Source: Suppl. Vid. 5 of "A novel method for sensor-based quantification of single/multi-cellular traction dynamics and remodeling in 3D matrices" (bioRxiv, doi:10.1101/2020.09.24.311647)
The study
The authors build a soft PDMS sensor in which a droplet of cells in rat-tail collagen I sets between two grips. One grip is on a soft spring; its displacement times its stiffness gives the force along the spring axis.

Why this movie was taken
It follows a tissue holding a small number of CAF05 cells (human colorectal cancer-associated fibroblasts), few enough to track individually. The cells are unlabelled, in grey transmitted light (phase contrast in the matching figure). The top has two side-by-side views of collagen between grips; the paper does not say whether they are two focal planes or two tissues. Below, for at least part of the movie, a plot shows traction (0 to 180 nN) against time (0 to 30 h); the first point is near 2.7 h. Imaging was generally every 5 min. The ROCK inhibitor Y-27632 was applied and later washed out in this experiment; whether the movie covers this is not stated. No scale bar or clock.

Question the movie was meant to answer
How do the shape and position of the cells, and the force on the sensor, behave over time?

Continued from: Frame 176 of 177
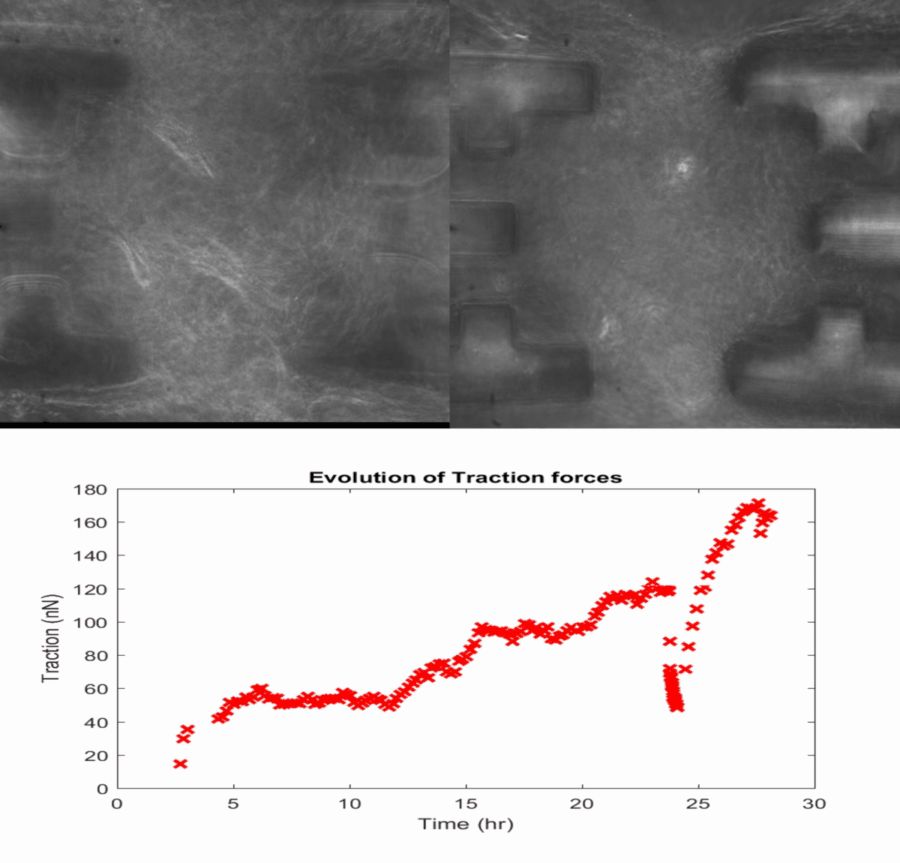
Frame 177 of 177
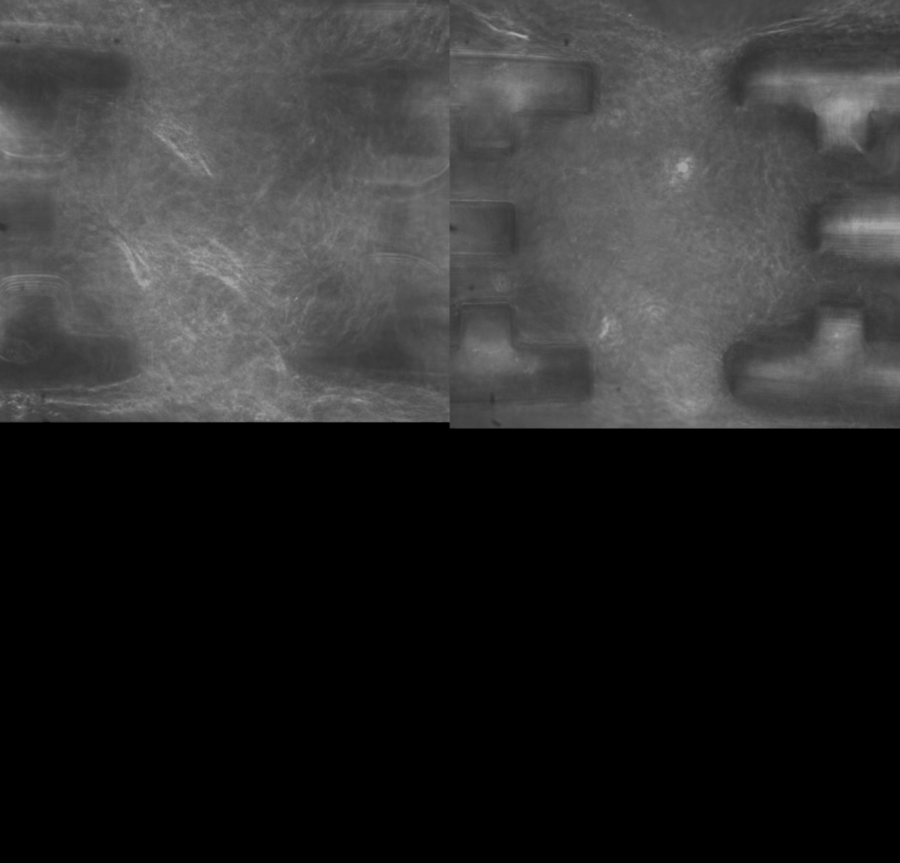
The tissue does not visibly change over this last interval, and its tension can no longer be followed because the traction plot is gone; that missing record is not a loss of force. In the cluster view, the upper fibroblast, the strand-like cell with its distinct tip and the fibrous central cell all keep their shape, direction and place, and in the other view the upper mid-gel cell stays compact. Nothing suggests sudden detachment or gel recoil, so the cells probably still hold the collagen under the high tension last read, near 164 nN.

The persisting spindle of the upper fibroblast supports lasting polarisation. The strand-like cell's tip also persists, so it is no momentary flicker, but this cannot show whether it is newly formed or was revealed by refocusing. One step is also too short to tell whether contraction has truly reached balance.

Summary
Cancer-associated fibroblasts pull on collagen through adhesions and actomyosin, and the fibrils pass the net axial force to the spring. Traction rose from about 15 nN at 2.7 h to about 42 nN by 4.4 h, while most cells were still rounded. It stayed at about 50-60 nN until nearly 12 h, even as cells elongated, shortened and moved. It then climbed to about 97 nN by 15.7 h, held near 88-99 nN until 20 h, and rose again to 111-124 nN.

Near 23.8 h it fell within minutes from about 118 to 72 nN, then to 49 nN by 24.1 h, with no general cell rounding. From 24.4 h it recovered past its earlier level, peaking near 171 nN by 27.6 h and reading about 164 nN at 28.1 h. This fits ROCK inhibition and washout, though neither is marked in the movie. By the end, three cells in one view are elongated, while the upper mid-gel cell in the other is compact. Tension therefore seems to be a collective state of cells and remodelled collagen, maintained despite individual turnover.

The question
The movie answers this partly. Force behaviour is clear: early build-up, plateau, two later rises, sharp loss and overshooting recovery (plots in frames 1-176; frame 177 has no plot). However, the views and plot are out of step. The plot skips about 1.3 h after its third reading, and from about frame 12 the views trail it by eight frames: grip displacement matches traction almost perfectly with that offset (correlation 0.99, against 0.80 without it). Frames 123-143 therefore plot the force loss while the views show the recoil in frames 131-151. Shapes and forces within one frame should not be read as simultaneous.

Cells go from mainly round (frame 1) to uneven, reversible spreading (frames 18-32), then polarised, fibrous forms in one view (frames 76-177). The upper fibroblast's travel toward the grip by frame 76, against that grip's own advance, is the best case for migration. The moving grips advance together in both views, so the views are probably two depths of one tissue, and later shifts of other cells partly reflect gel shortening. Even after alignment, force cannot be linked securely to particular cells: the central cell's near-axial point grows and shortens around the last rise, but other cells change independently, focus varies, and some cells may lie outside the views.

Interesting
1. Tension rises in stages separated by hours-long plateaus. This could mean recruitment of individual cells or collagen stiffening that feeds back on contractility. The stages are clear, but their cause is uncertain. Labelled actin and adhesions, with laser ablation of single cells, would test it.

2. Tension rebounds about 40% above its level before the drop. The central cell's long extension appears just before the loss (views in frames 124-129), persists through low tension and thickens during recovery (frames 152-164), so it might give reactivated myosin more collagen to pull; rebound Rho signalling or fresh medium could also contribute. The overshoot is clear, its mechanism speculative. Medium-exchange controls, a RhoA biosensor and blebbistatin washout would separate these.

3. The free gel edge is already curved inward between the grips in frame 1, with fibres along it, and hardly moves across the axis in frames 13-129 while the moving grips advance. The waist was therefore probably set during gelation or the first contraction, and visible later shortening is mainly axial. Cells may still pull across the axis without moving this edge. Collagen reflection imaging with embedded beads, or a two-axis sensor, would test it.

